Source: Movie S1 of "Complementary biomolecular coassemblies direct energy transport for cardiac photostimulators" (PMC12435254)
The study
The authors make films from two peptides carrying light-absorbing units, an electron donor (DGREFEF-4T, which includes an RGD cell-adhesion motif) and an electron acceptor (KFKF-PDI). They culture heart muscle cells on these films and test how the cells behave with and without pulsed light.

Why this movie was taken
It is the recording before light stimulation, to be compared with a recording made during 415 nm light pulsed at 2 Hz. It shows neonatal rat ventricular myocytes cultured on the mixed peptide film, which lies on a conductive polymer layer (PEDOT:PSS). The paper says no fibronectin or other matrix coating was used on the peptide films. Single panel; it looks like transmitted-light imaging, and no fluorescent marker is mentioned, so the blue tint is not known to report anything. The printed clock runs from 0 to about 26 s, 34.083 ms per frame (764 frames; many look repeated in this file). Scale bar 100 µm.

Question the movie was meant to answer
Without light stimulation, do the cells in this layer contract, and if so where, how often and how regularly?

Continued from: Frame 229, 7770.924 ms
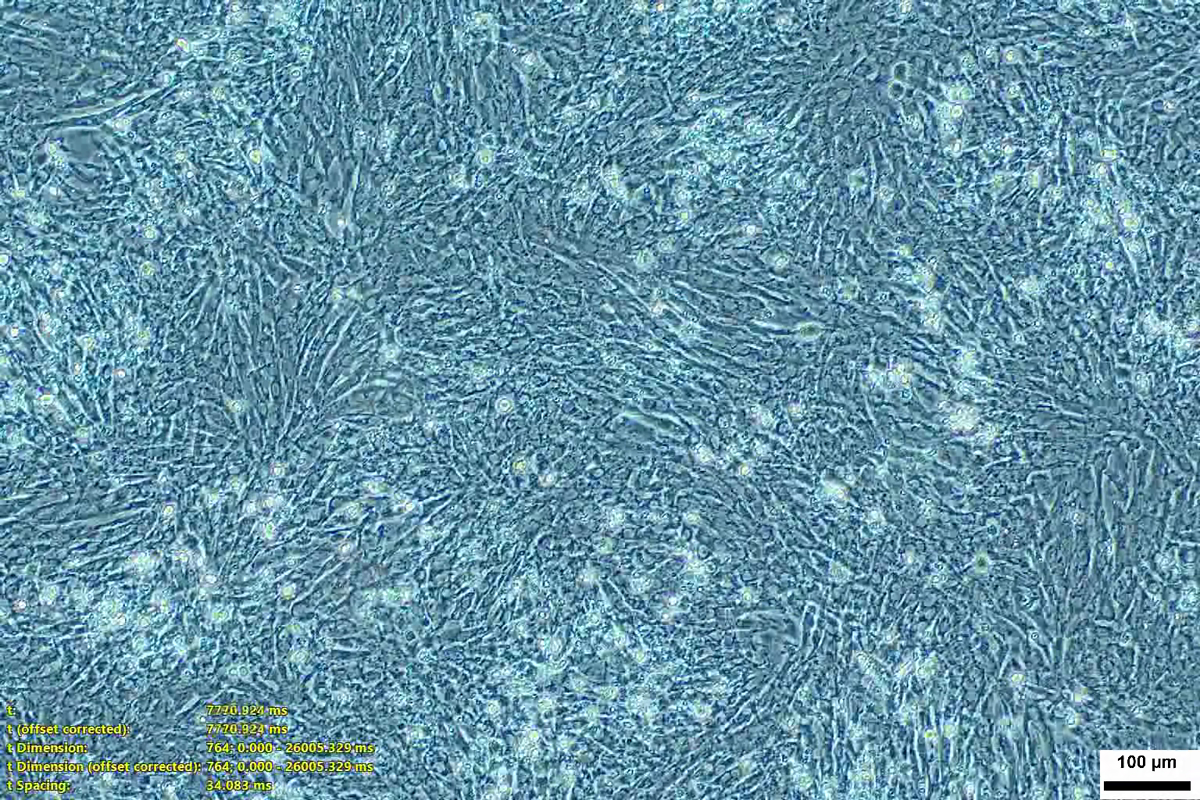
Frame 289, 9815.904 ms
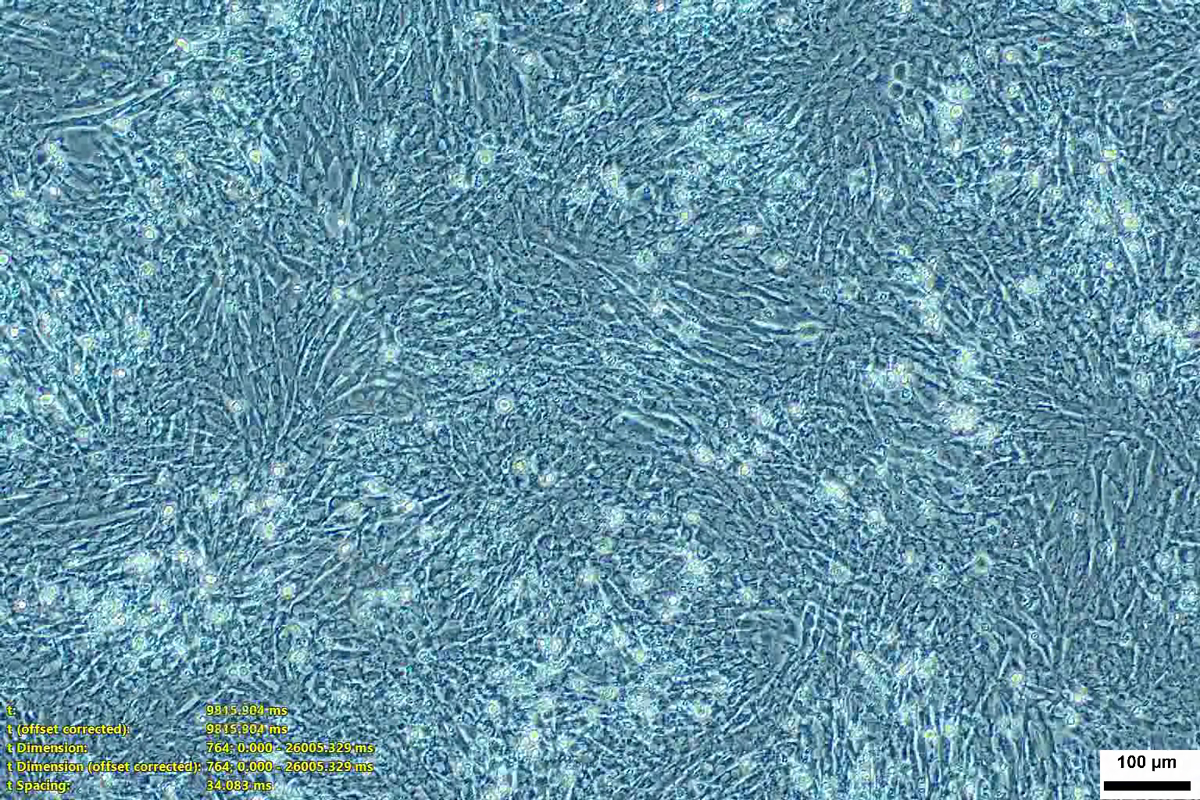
The myocyte sheet stays at mechanical rest through another 2 s. The fan-like array, the oblique bundles below its root and the rounded bodies on top keep the same spacing, and the small texture changes neither share a direction nor repeat as pull and release.

Nearly 10 s have now passed without a visible beat. Single brief twitches could still be missed, but a sustained rhythm would have to be weak, confined to a small patch or repeatedly fall between the sampled views. The cells are probably sitting at a stable resting potential with no pacemaking group strong enough to drive the sheet, although action potentials with too little calcium release or sarcomere force to move attached cells would look the same.

If this quiet lasts, it gives the light experiment a useful baseline: contractions locked to the 2 Hz pulses would suggest cells brought to threshold, rather than an existing fast beat being re-timed.

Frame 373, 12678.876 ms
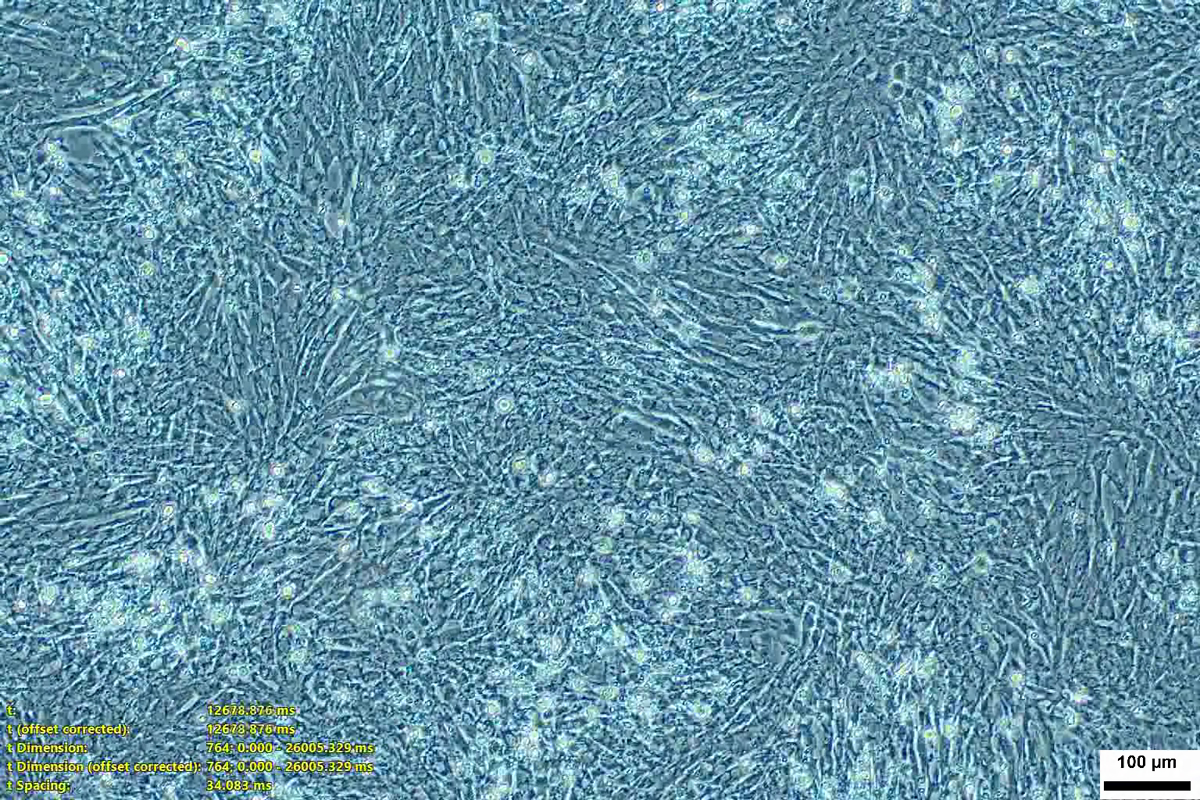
The myocyte sheet stays mechanically at rest through another 2.9 s, bringing the quiet to nearly half the recording. The roots of the fan-like array, the oblique bundles below it and the broad bundle beside it keep their spacing, and the small contrast changes never become a shared pull and recoil. The whole field has slid by about 1 µm since the start, steadily and all together, as stage drift would do and a beat would not.

The rounded bodies have also kept their places on the sheet for over 12 s, so most are probably stuck to it rather than floating freely. Those attached to contracting cells should be carried along, which makes their stillness modest extra evidence against beating beneath them.

The likeliest state remains relaxed sarcomeres with no effective pacemaker, though sparse or weak twitches could be missed. In the light experiment, contractions locked to the pulses would show that light triggers shortening, but not whether charge at the film, local heating or photochemistry brought the cells to threshold.

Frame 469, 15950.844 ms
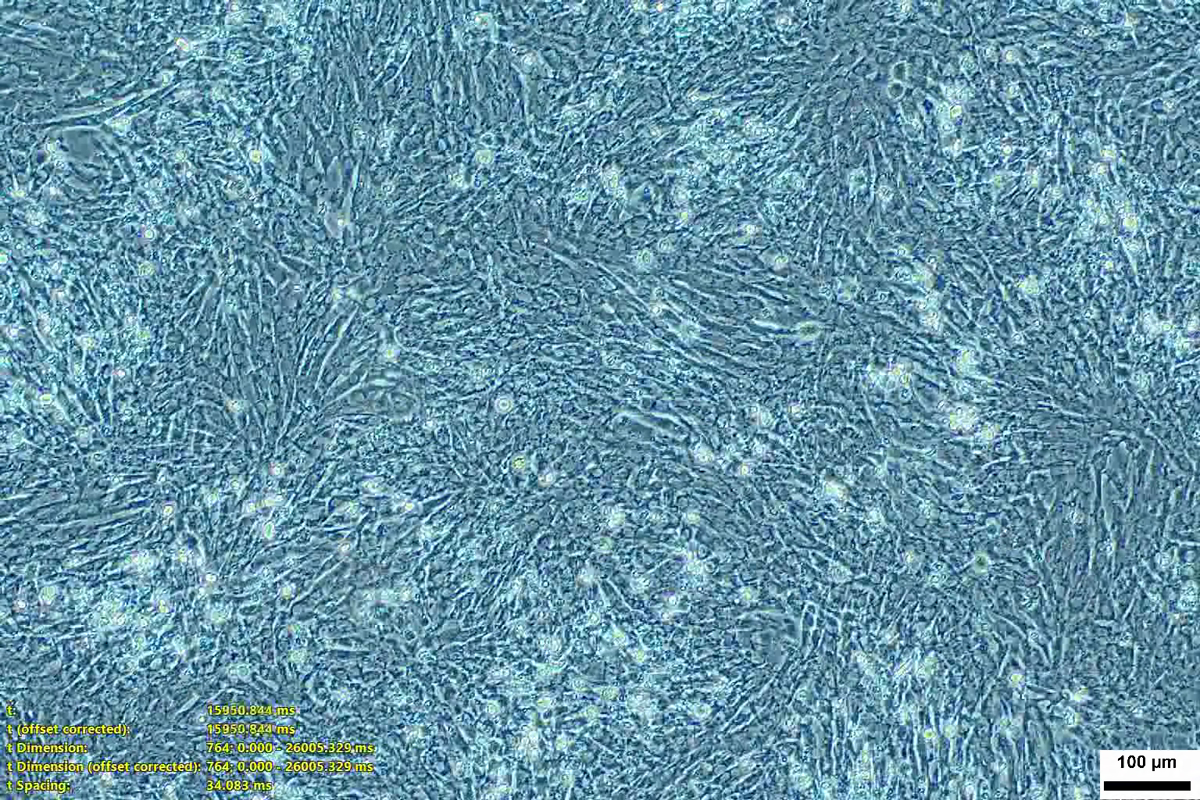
The myocyte sheet stays mechanically quiet through another 3.3 s, extending the visible rest to about 16 s. The fan-like array, the oblique bundles below its root and the rounded bodies among them keep the same spacing, and no group of cells shifts against its neighbours by more than about 0.3 µm.

Evenly spaced pictures could repeatedly catch a regular beat at the same resting phase. The file renews the picture about every 0.41 s, so a steady rhythm of about 2.4 Hz might hide in this way, but beats at 1 or 2 Hz would be met at a different phase each time. A hidden strong rhythm at those rates is therefore unlikely, though rare single twitches or shortening too weak to see remain possible.

The cells also show no slow rounding up or pulling apart, so their attachment to the film and to each other appears stable over these seconds. The quiet is thus probably not caused by acute detachment, but stable shape cannot show whether the resting myocytes remain excitable.

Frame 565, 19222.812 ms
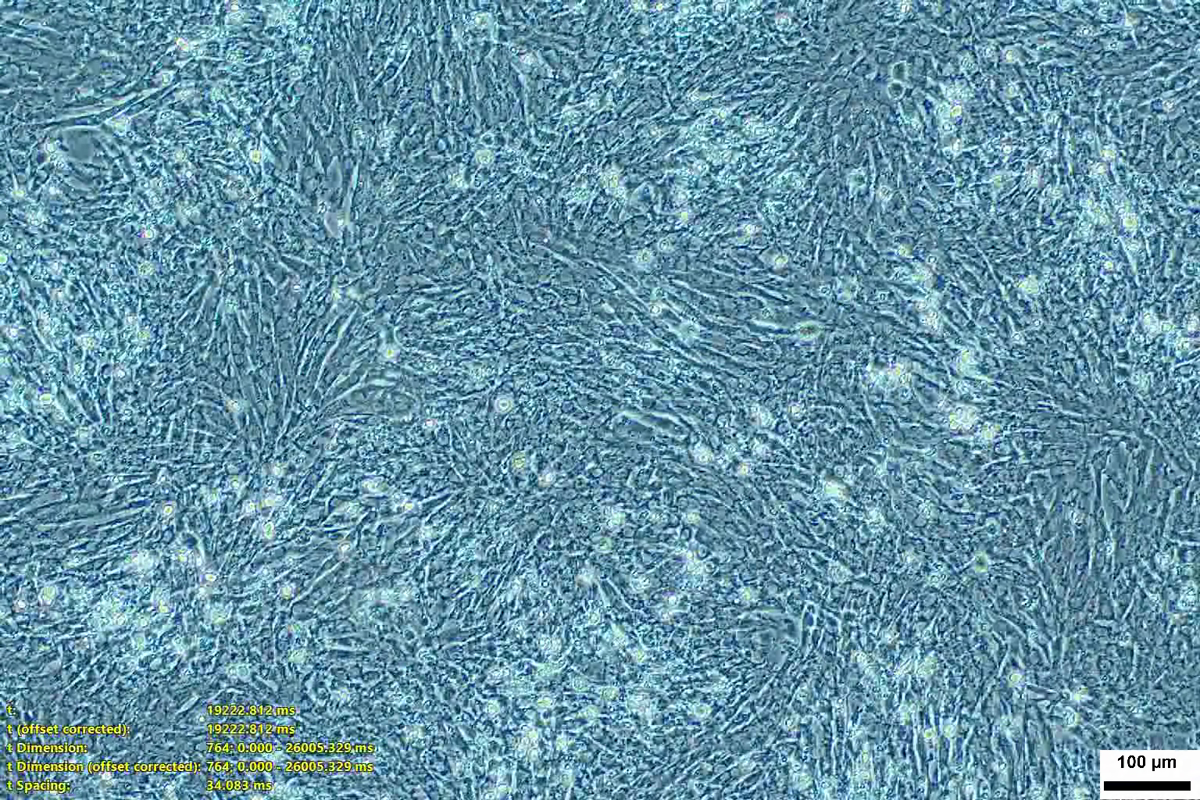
The myocyte sheet stays mechanically at rest through another 3.3 s, bringing the visible quiet to about 19 s, nearly three-quarters of the recording. The cells converging at the root of the fan-like array, the oblique bundles below it and the rounded bodies among them keep their spacing, and the texture flicker does not become a shared pull and release.

The sheet also shows no patchwork of small, out-of-step twitches, which poorly coupled beating cells or cells overloaded with calcium can produce in cardiac cultures generally. Silence in most cells therefore looks likelier than vigorous but uncoordinated beating, though faint twitching within single cells would be hard to resolve at this scale. Rare beats between views also remain possible, and the movie still cannot tell excitable resting myocytes from unresponsive ones.

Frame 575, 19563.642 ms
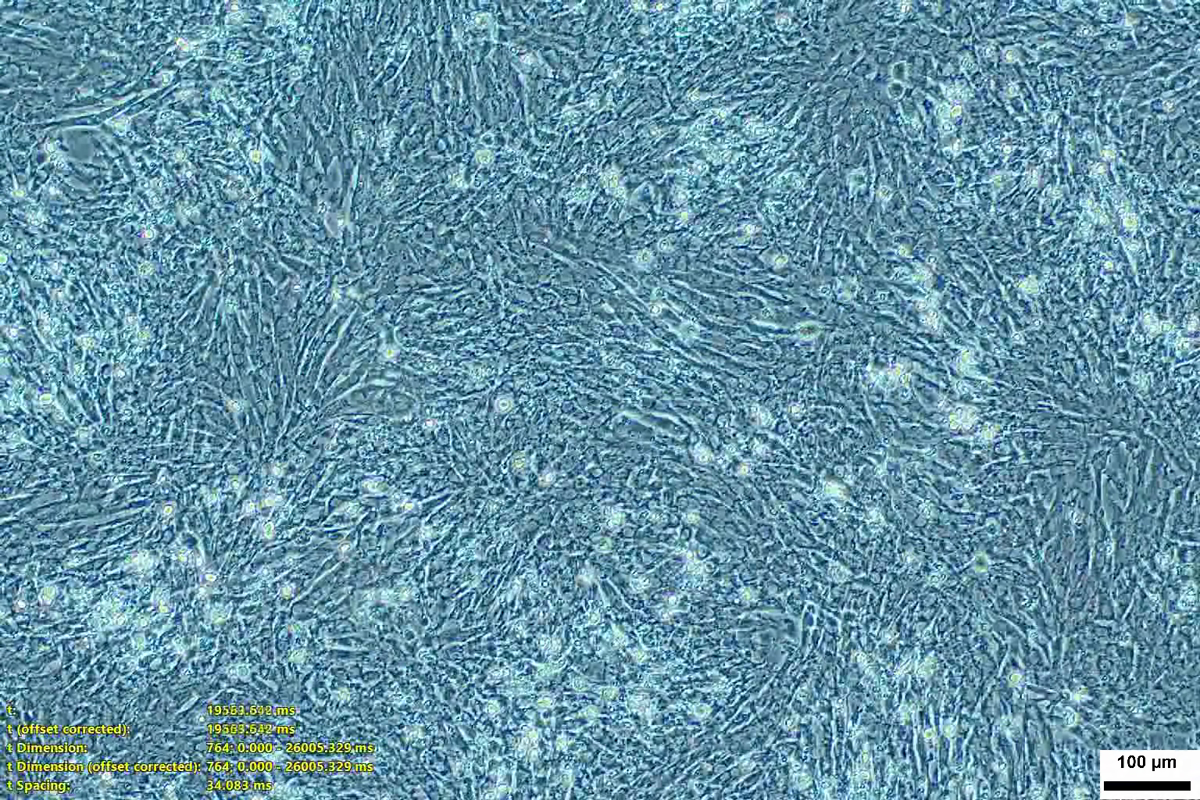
The myocyte sheet shows no clear contraction over this 341 ms, so its cells are probably still in diastole, with low cytosolic calcium and relaxed sarcomeres. Cell texture changes slightly around the root of the fan-like array and in the oblique bundles below it. However, the long cells do not converge, and the rounded bodies among them keep their spacing. A twitch strong enough to shorten these bundles should carry those bodies with it, so the change is more likely compression than sarcomere shortening, although a very weak local contraction cannot be excluded.

The interval is close to the length of a single twitch in neonatal rat cultures. A strong beat lasting throughout it would therefore be hard to miss, but a brief one could have risen and relaxed between views. The stillness adds modestly to the case against an active pacemaking group here, without showing whether the cells could respond if stimulated.

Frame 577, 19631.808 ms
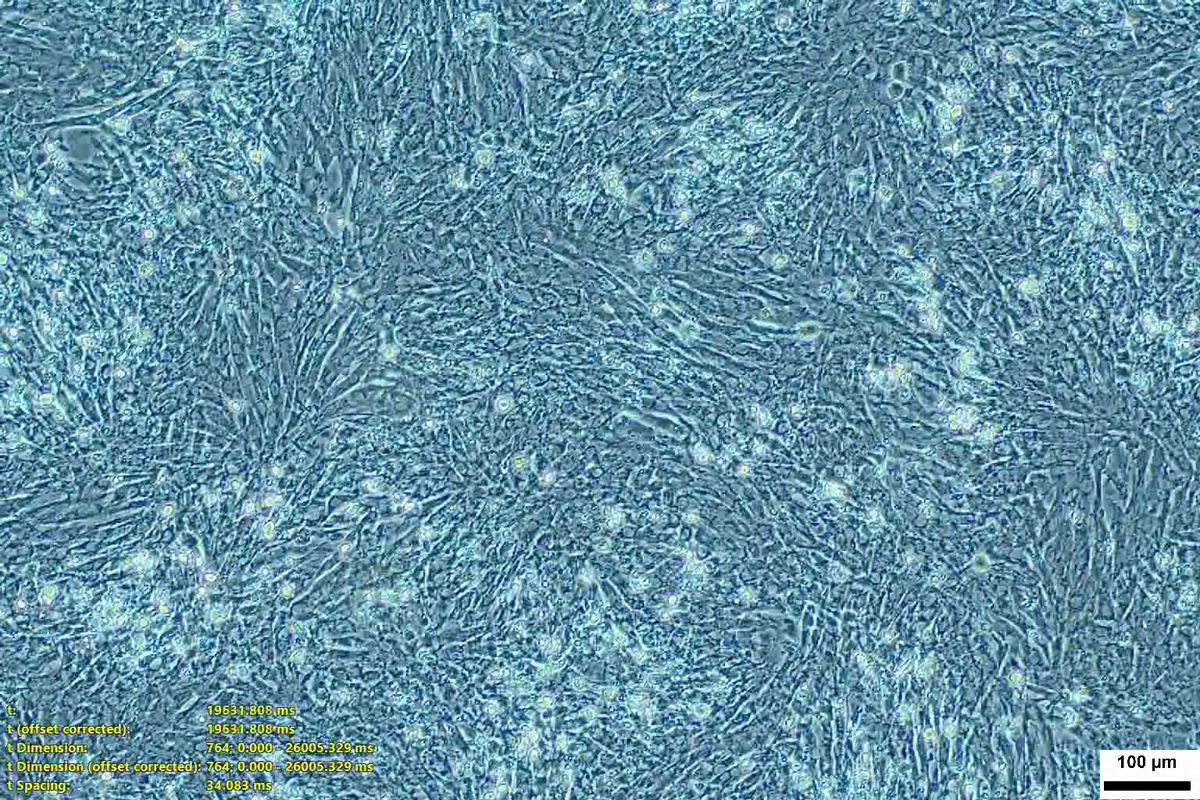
The myocyte sheet stays mechanically at rest across this pair of views. The long cells meeting at the root of the fan-like array do not draw together, the near-parallel bundle beside them does not shorten, and the rounded bodies among them keep their spacing. The slight change in fine cell texture has no direction and moves no neighbours, so it is more likely compression than sarcomere shortening.

The clock advances 68 ms, but the first view mostly carries over cell detail from up to 0.2 s earlier, and only the second is fully renewed. In neonatal rat cultures a twitch takes roughly 100 to 200 ms to reach its peak, so a strong beat well under way in the renewed picture should have shifted the bundles, and none moved by more than about 0.2 µm. The faint texture change in the previous view has not grown into a pull, which further weakens the idea of a local contraction starting there. The cells are probably still in diastole, though very weak shortening would remain hidden.

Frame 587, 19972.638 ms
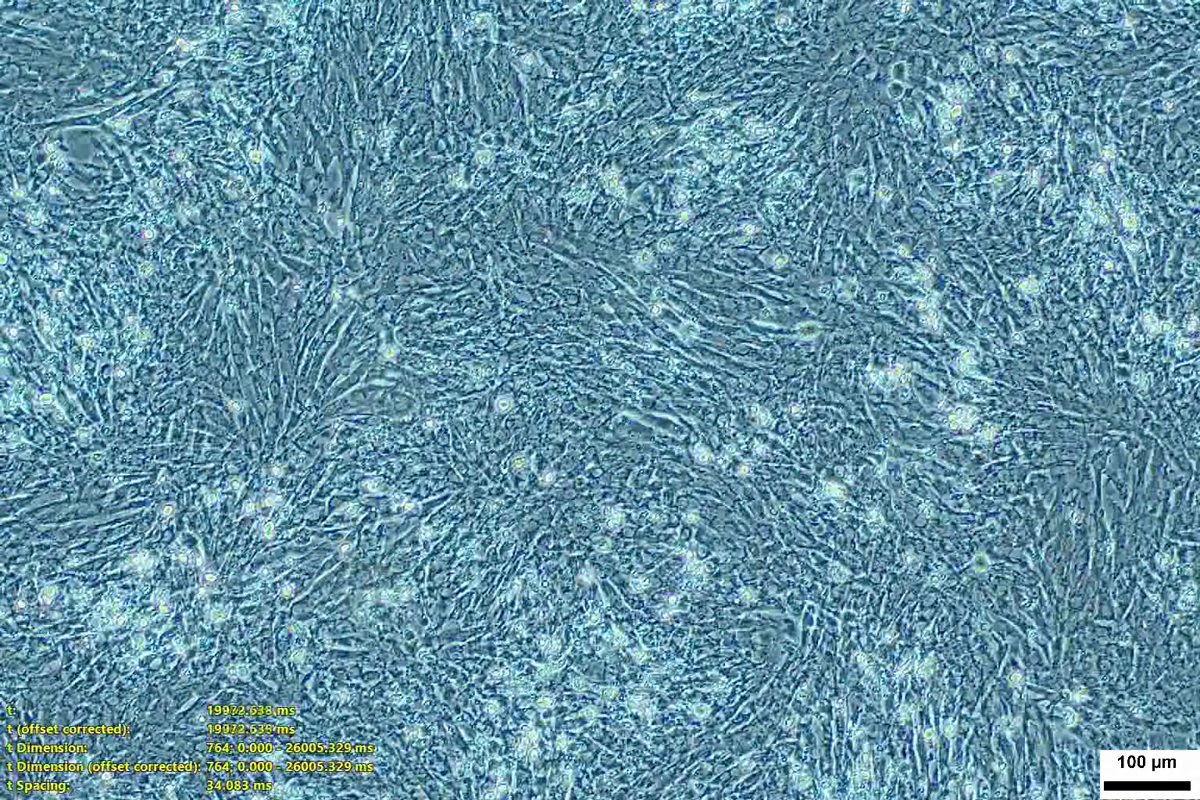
The myocyte sheet stays at mechanical rest through another 341 ms, so the cells are probably still in diastole, with sarcomeres relaxed. Neither the cells between the fan-like array and the long oblique bundle nor the rounded bodies resting on them are drawn together and released.

This stretch adds little independent evidence, because the file mostly repeats the picture it renewed at the start of the interval. A large, sheet-wide shortening would probably have forced new picture content and so been recorded, but a weak or brief twitch could have been dropped. The unchanged arrangement fits the quiet before it without strengthening the case much. It also says nothing new about whether the cells are excitable: a slow pacemaker could still be between beats, and weak shortening would remain hidden.

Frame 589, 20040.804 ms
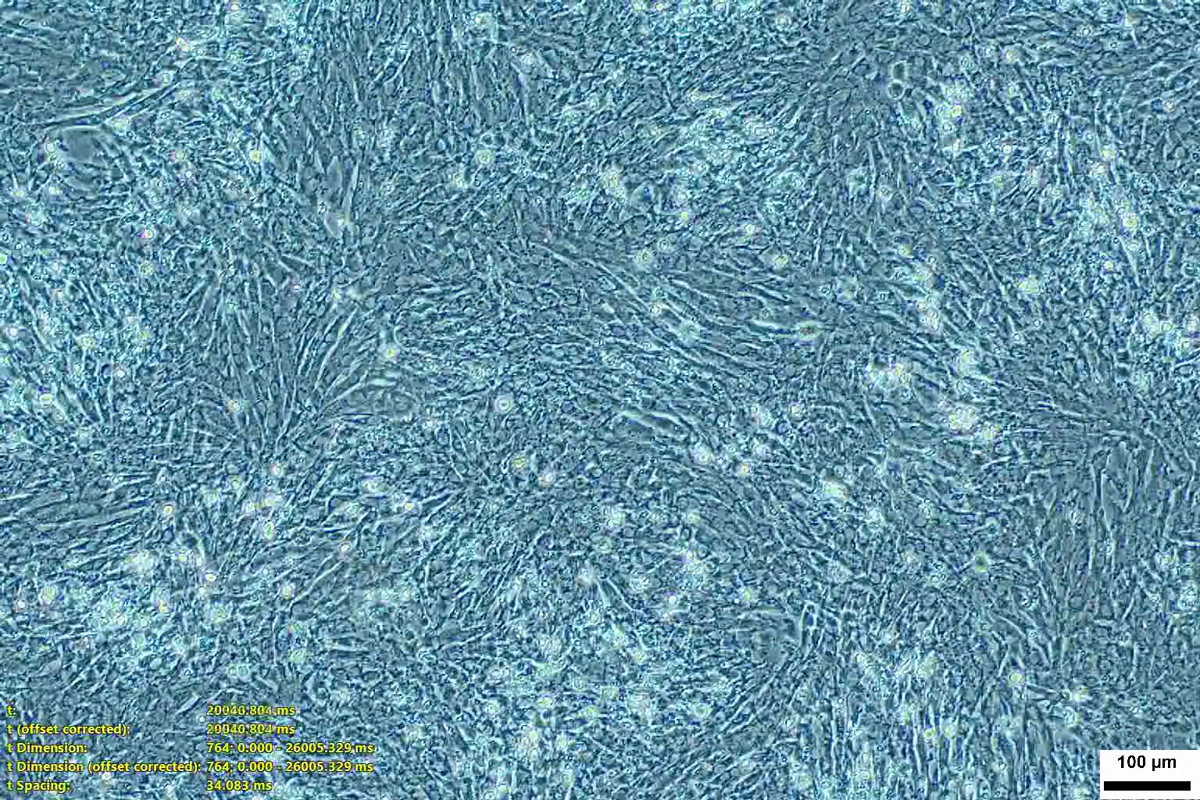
The myocyte sheet remains at mechanical rest in this newly renewed picture. Toward the right edge, where bundles running across the sheet meet the near-parallel cells, neither group shortens, and the rounded cell clusters beside this junction keep their spacing. Cells meeting at such different angles should pull unevenly on one another during a strong beat, so their unchanged arrangement suggests that their sarcomeres are still relaxed.

The cell outlines change over the whole field because the file renews everything at once here, about 0.4 s after the last renewal. That breadth alone would not rule out a beat: in neonatal rat layers generally, excitation travels at roughly 20 to 27 cm/s (PMC3564921) and would cross this 1.4 mm field in under 10 ms. It is the lack of displacement that rules against a strong contraction. The cells are probably still in diastole, though weak shortening could remain hidden.

